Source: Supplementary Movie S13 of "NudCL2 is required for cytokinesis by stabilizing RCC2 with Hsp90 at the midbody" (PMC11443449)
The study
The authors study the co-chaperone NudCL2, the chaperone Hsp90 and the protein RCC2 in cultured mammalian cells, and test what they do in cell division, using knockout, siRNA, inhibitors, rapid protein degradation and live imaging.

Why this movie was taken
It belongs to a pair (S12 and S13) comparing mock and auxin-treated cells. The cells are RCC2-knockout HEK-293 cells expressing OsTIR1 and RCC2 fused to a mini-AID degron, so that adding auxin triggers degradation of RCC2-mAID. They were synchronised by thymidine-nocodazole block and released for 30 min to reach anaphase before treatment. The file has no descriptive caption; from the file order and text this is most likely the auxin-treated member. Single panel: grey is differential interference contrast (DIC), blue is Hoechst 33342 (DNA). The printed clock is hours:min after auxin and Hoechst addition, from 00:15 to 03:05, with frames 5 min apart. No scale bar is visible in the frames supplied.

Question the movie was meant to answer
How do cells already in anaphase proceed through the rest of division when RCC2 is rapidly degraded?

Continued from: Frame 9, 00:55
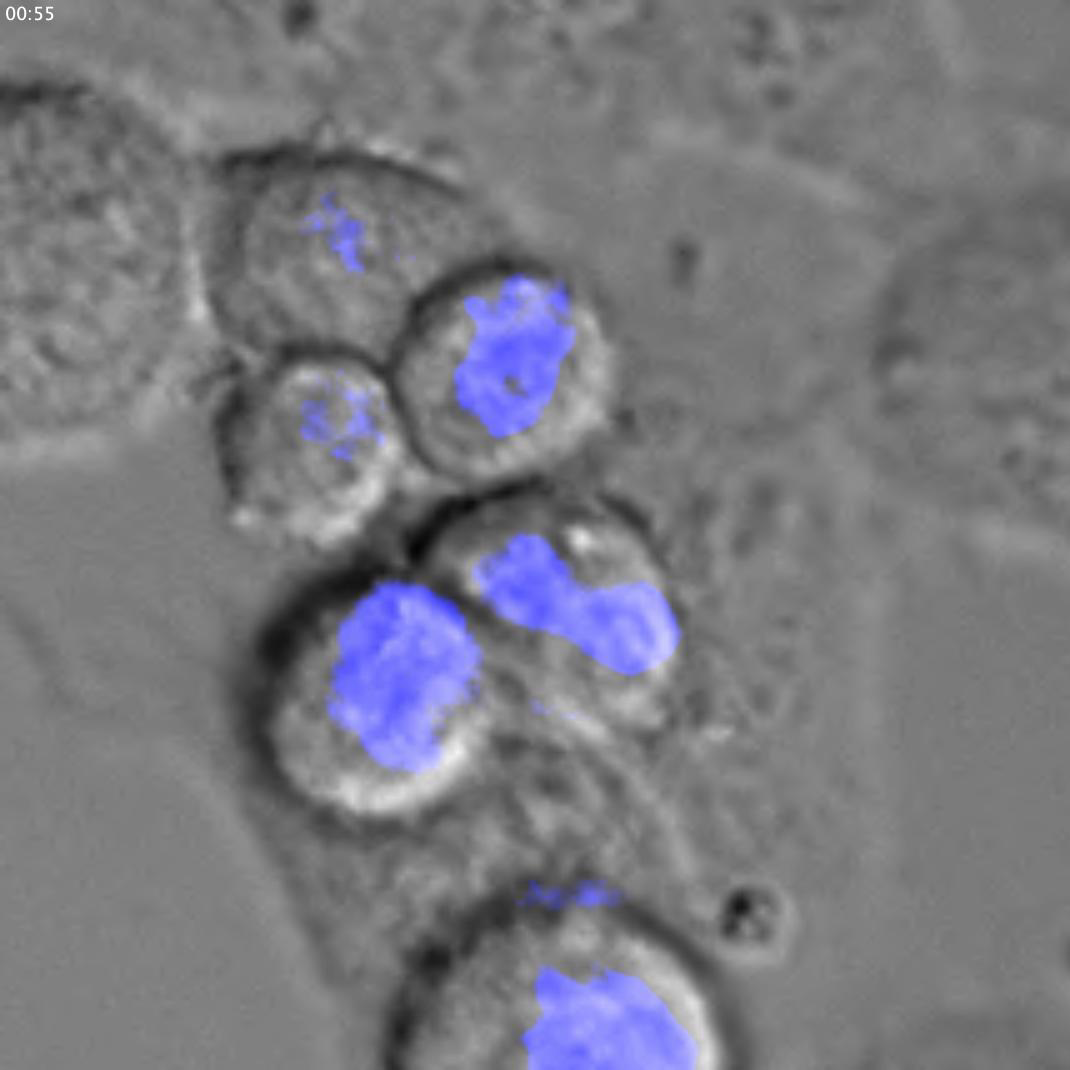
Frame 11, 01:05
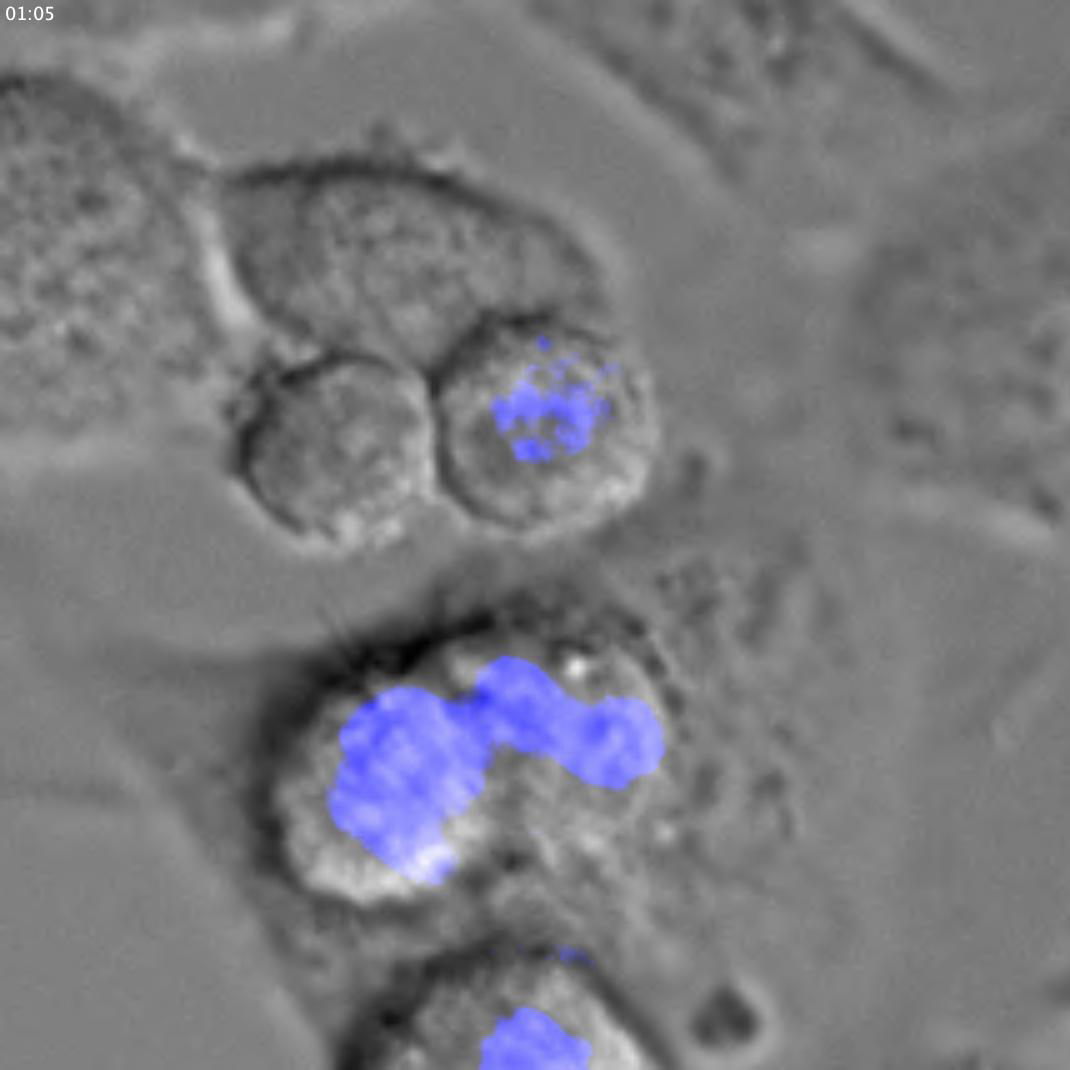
The two daughters now appear to be fusing back into one cell, so the furrow is probably regressing about an hour after auxin. The boundary between them was weakening by 01:00; by 01:05 much of it is lost, the upper-flank notch has smoothed into a nearly continuous outline, and the chromatin masses touch. My 00:55 reading that the furrow was holding now looks premature. A dip remains on the opposite flank, and overlapping daughters could look similar.

The chromatin contact is probably two masses brought together, since no strand linked them before. Hoechst faded in the neighbours meanwhile, so a general brightening does not explain it.

Regression this late implies that abscission had not sealed the daughters apart. RCC2 loss may have weakened midzone signalling or the ring's anchorage to the membrane, neither of which is imaged; prior nocodazole or Hoechst phototoxicity could contribute, so the mock cell matters. Fine fibres at the outer edge, now clear of the neighbouring pair, are probably retraction fibres.

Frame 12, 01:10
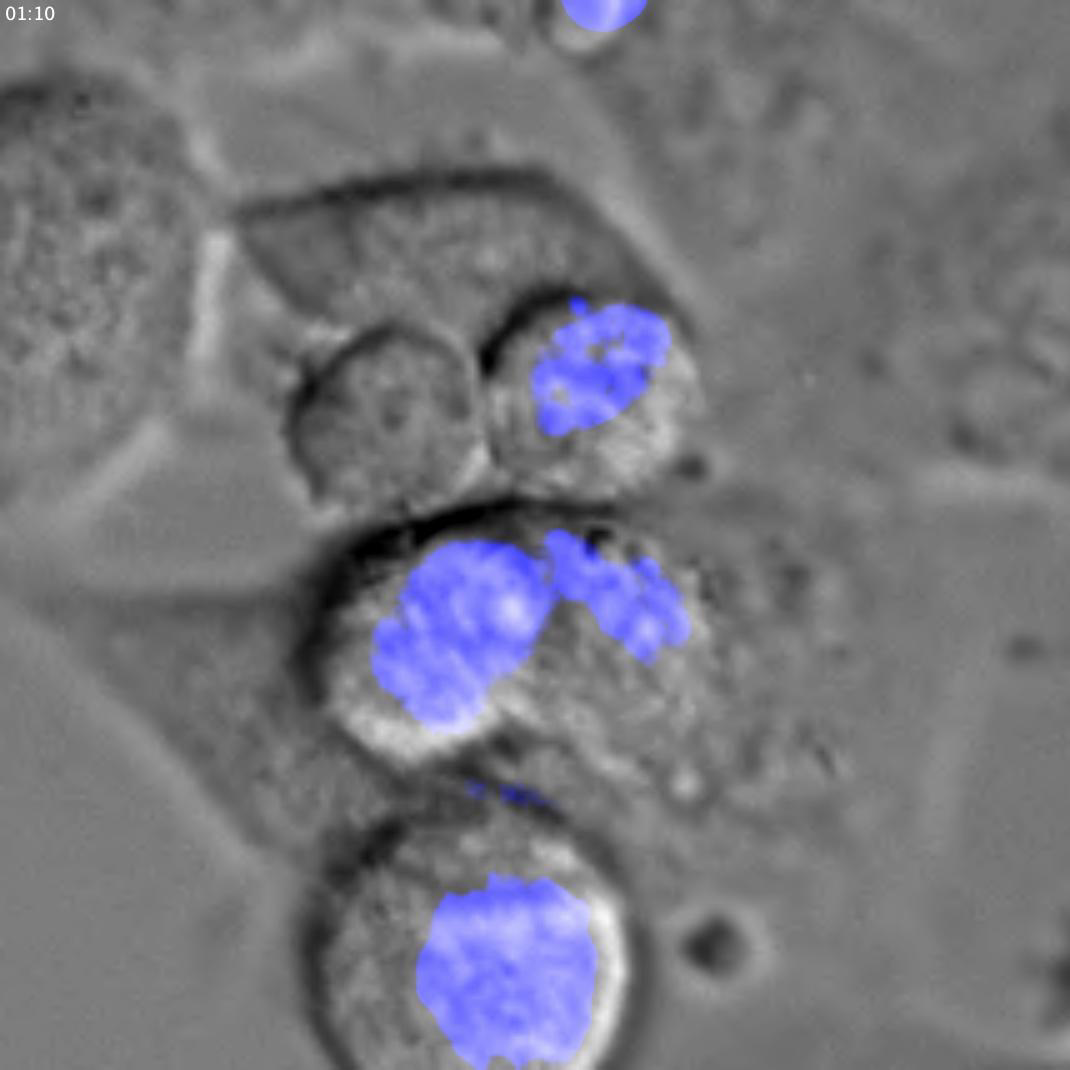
The two daughters remain joined along one nearly continuous outer edge, with no clear boundary restored between them, so furrow regression is still the leading reading. It is not proven: the lower daughter keeps a rounded rim and the opposite-flank dip persists, while the upper daughter's cytoplasm looks flat and granular. An upper daughter spreading early and overlapping its sister would look much the same.

Their chromatin has not merged. The broad contact at 01:05 has narrowed to a touching point with a faint seam, supporting two separate masses brought together. In other cells, failed cytokinesis typically leaves one binucleate cell, which these masses could be heading toward.

The lower mass stays a broad oval, while the upper has become a thinner, ragged bar. Neighbours' Hoechst strengthened meanwhile, so general dimming does not explain this; rotation or focus probably does, rather than recondensation. The pair again lies against the neighbouring two cells, and the retraction-like fibres are no longer visible, so I give them little weight.

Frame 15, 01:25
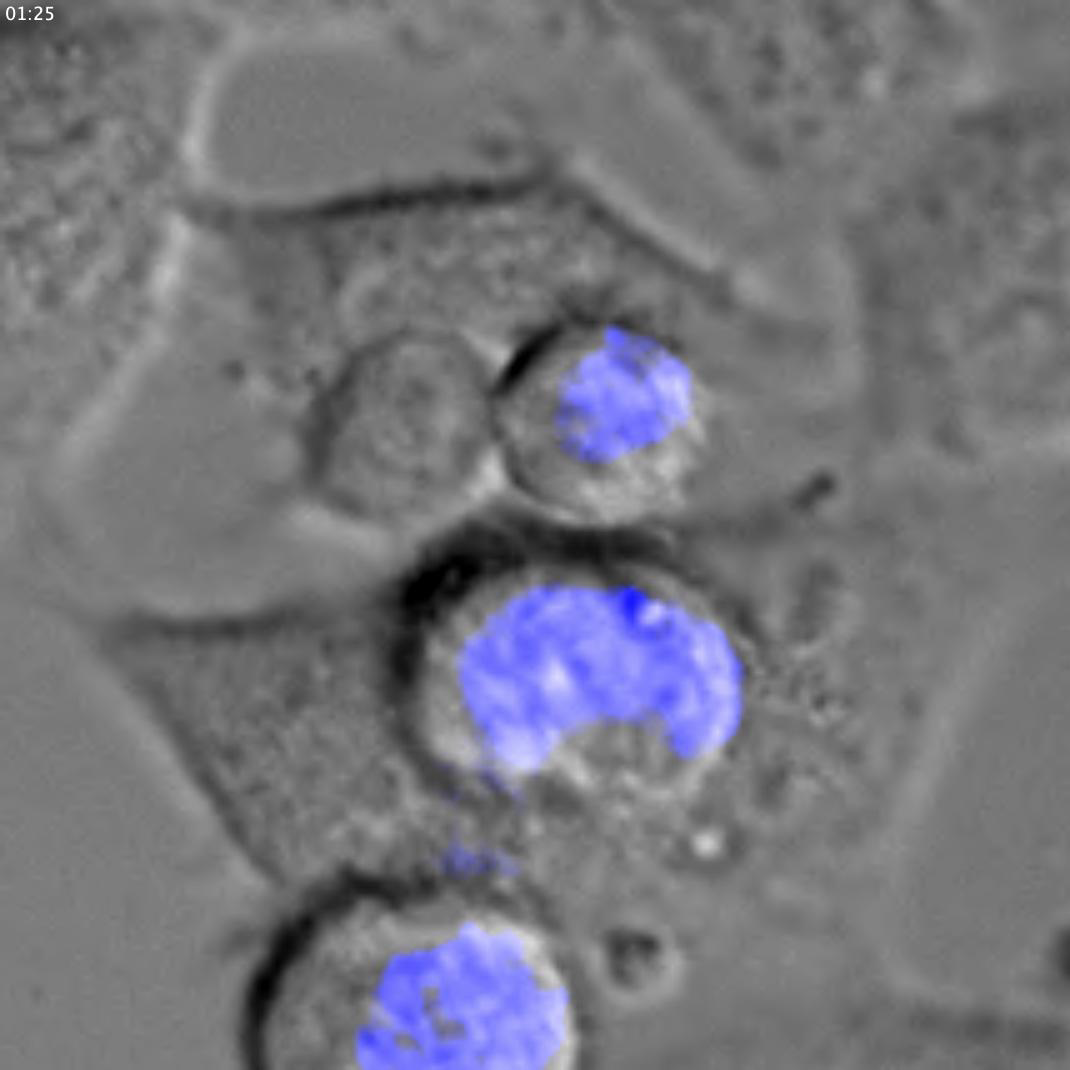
The two daughters now look like one cell, which strengthens furrow regression as the cause. By 01:15 a single smooth, rounded outline enclosed both chromatin masses. It has held for 10 min, with no boundary returning and the opposite-flank dip largely filled by granular cytoplasm. The early-spreading reading of the upper daughter now looks unlikely, because its side is rounded and the flat granular area lies outside it, probably in an underlying cell. Tightly overlapping daughters remain possible.

The chromatin forms a continuous horseshoe, and the faint seam is gone. It stayed joined as Hoechst weakened in a small neighbour at 01:25, so brightening alone does not explain it. Two nuclei pressed together are likelier than true nuclear fusion, which this projection cannot resolve. In other binucleate cells, microtubules and motors draw nuclei toward the centrosomes, so the hollow may mark that region, though this is a guess.

The upper mass is a broad lobe again, confirming that its thin bar at 01:10 was mostly rotation or focus.

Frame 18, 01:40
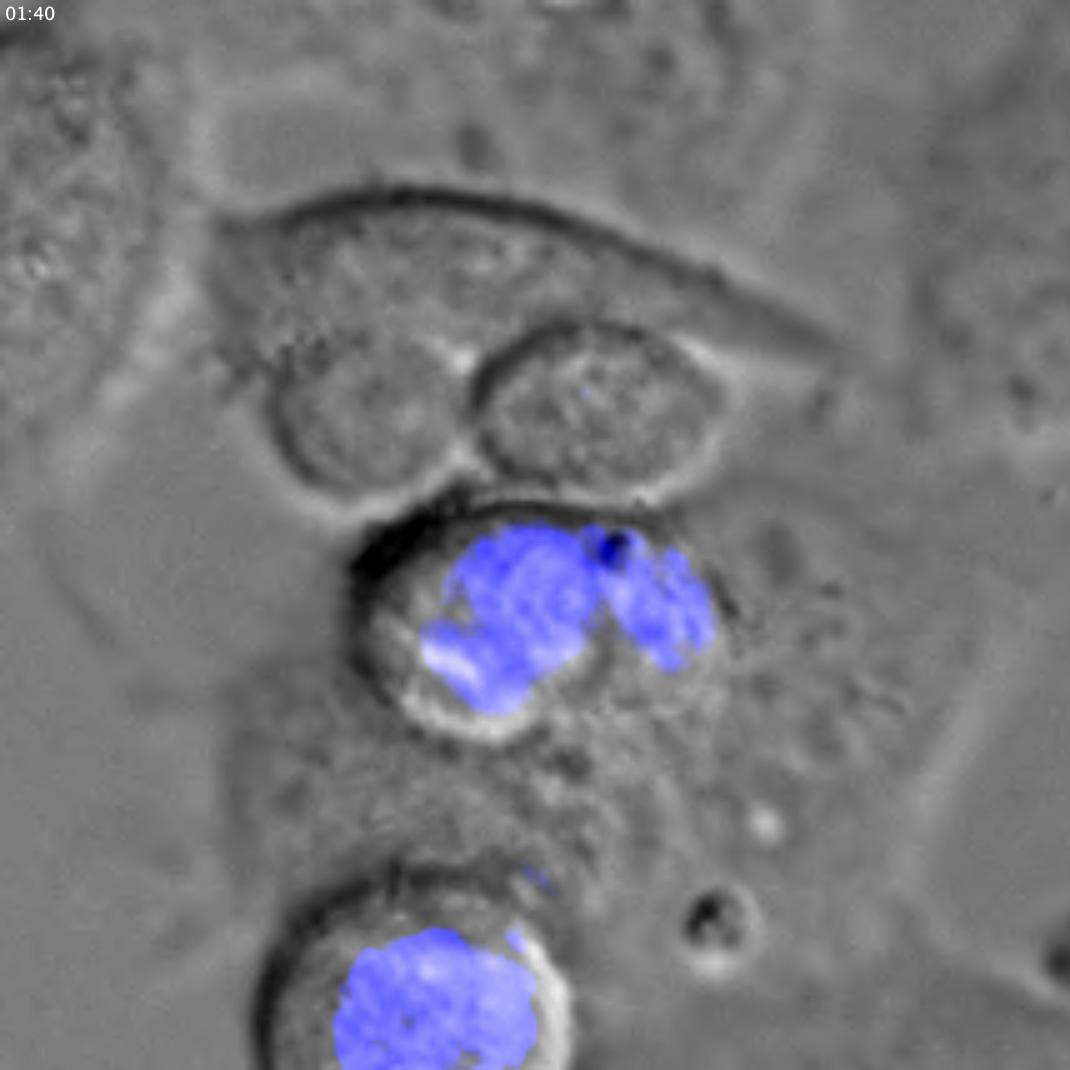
The chromatin in the central cell again shows two masses, which supports two abutting nuclei over true nuclear fusion. The horseshoe was still continuous at 01:30. By 01:35 a deep cleft divided a large, notched mass from a smaller one, leaving only a narrow contact, and this held at 01:40. The cleft could reflect nuclei shifting or rotating, but the total stained area also fell by about a tenth and one small neighbour's Hoechst disappeared, so focus or display threshold probably exaggerates the gap.

The outer margin past both masses is still continuous and no full boundary has returned, so furrow regression remains the leading reading. The body around the larger mass keeps a rounded rim, while the rim around the smaller mass is hard to separate from the granular cytoplasm of the underlying cell. Two tightly overlapping daughters therefore remain possible.

That small neighbour, round at 01:30, has become oval with a faint point at one end, probably because it is starting to spread. An adjacent flat cell pulled in its pointed corner by 01:30, probably by releasing an adhesion. The central cell shows neither change.

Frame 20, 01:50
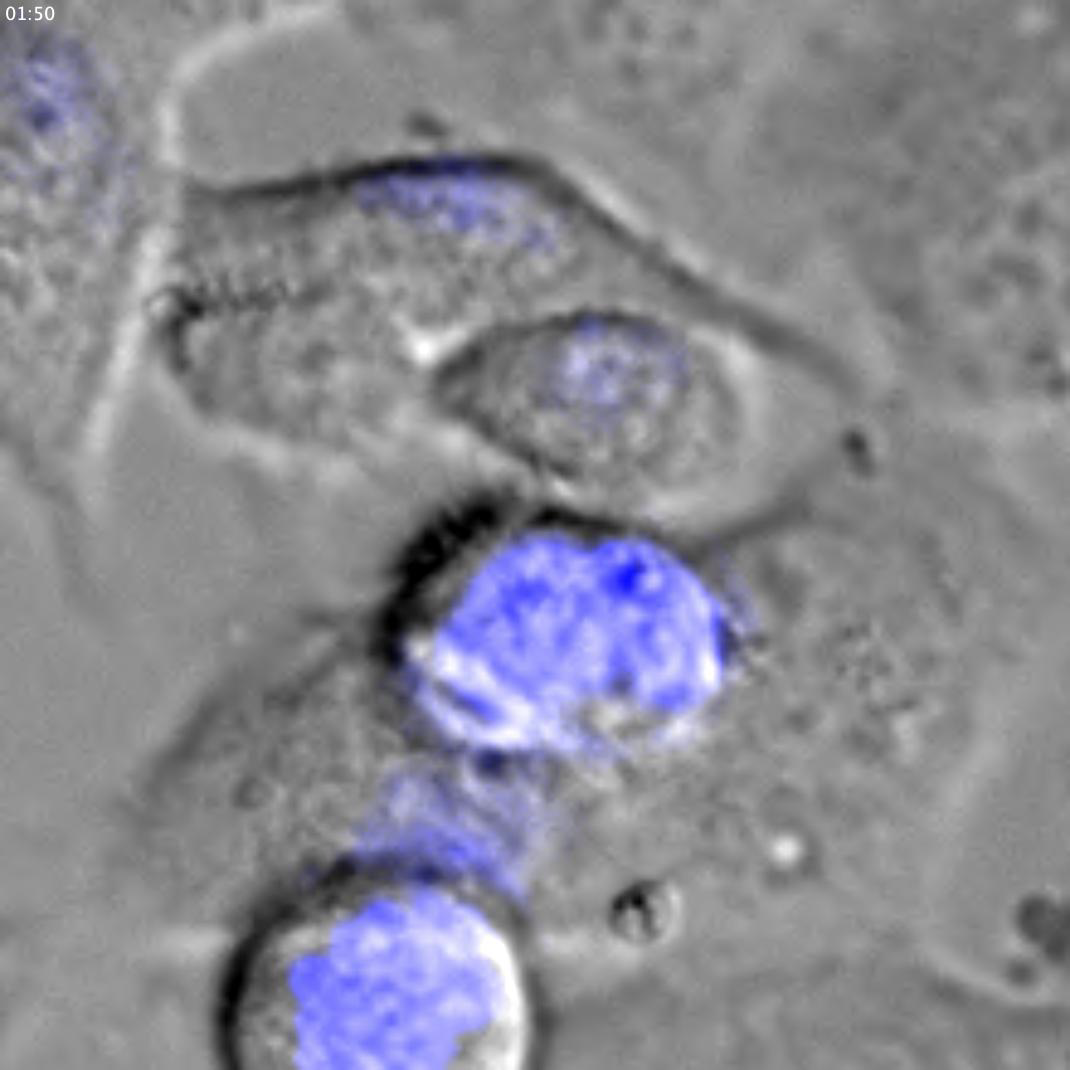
The central cell looks like one rounded body holding two abutting chromatin masses, which favours furrow regression. By 01:45 a clear rim enclosed the smaller mass as well as the larger, and it persists at 01:50. Tightly overlapping daughters are still not excluded.

The masses rejoined by 01:45, leaving one notch, but Hoechst rose in several neighbours too. The 01:40 cleft was therefore probably exaggerated by dim signal, and neither real separation nor nuclear fusion can be claimed. A diffuse Hoechst patch also appeared below the cell, most likely the nucleus of an underlying flat cell, which would explain the granular cytoplasm there.

Both small round neighbours are respreading. One had drawn out tapered ends by 01:45, and the other changed from round to flat and ragged-edged between 01:45 and 01:50, probably on new adhesions as cortical tension fell. The central cell stays rounded, with fine bristles on its outer cortex, probably filopodia or retraction fibres. Its delayed spreading could reflect stalled mitotic exit or stress from nocodazole or light.

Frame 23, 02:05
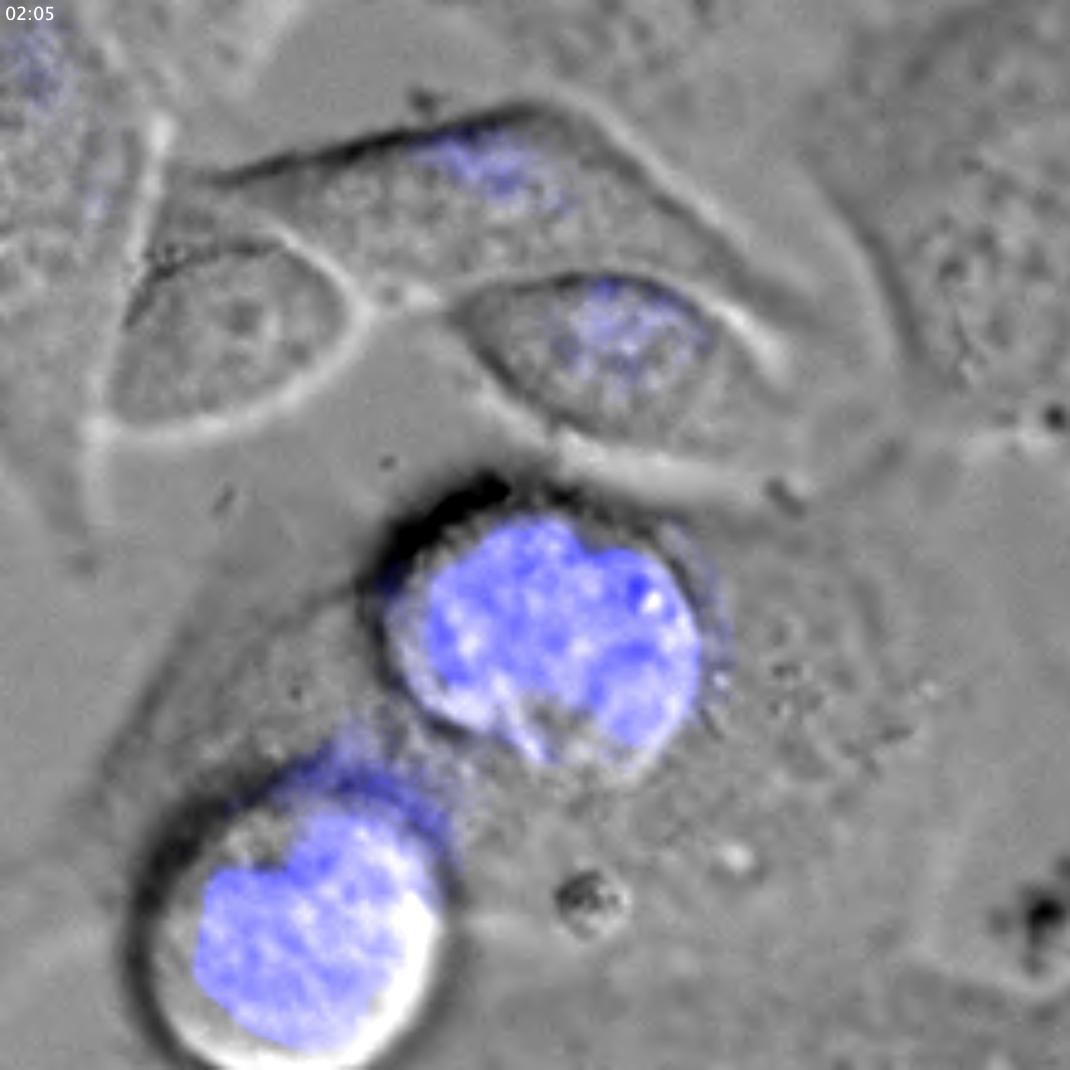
The central cell still looks like a single rounded cell with its chromatin in two joined lobes, fitting furrow regression into a binucleate cell. Over these 15 min its outline became rounder, and no boundary crossed it from edge to edge. By 02:05 the chromatin curves around a hollow, with a shallow notch on the opposite side, as two abutting nuclei would. A bright line along the chromatin's edge at 01:55 and 02:00 had shortened by 02:05 to a fold at the margin beside the hollow. It is probably a surface fold, though a remnant of the daughters' boundary is possible. Tight overlap remains unexcluded.

The cell has not spread, so its cortex probably stays tense or its adhesions have not re-formed; mitotic-exit delay or stress could do this. By contrast, the ragged neighbour in the small pair has flattened into a smooth-edged cell with a nucleolus-like body, supporting respreading there. It has drawn away from the tapered cell, leaving a narrow link that could be a bridge or simple adhesion.

The diffuse Hoechst patch now sits against the large round neighbour. It was separate from that cell at 01:45, so it is still most likely an underlying nucleus that the round cell partly covers, rather than glare.

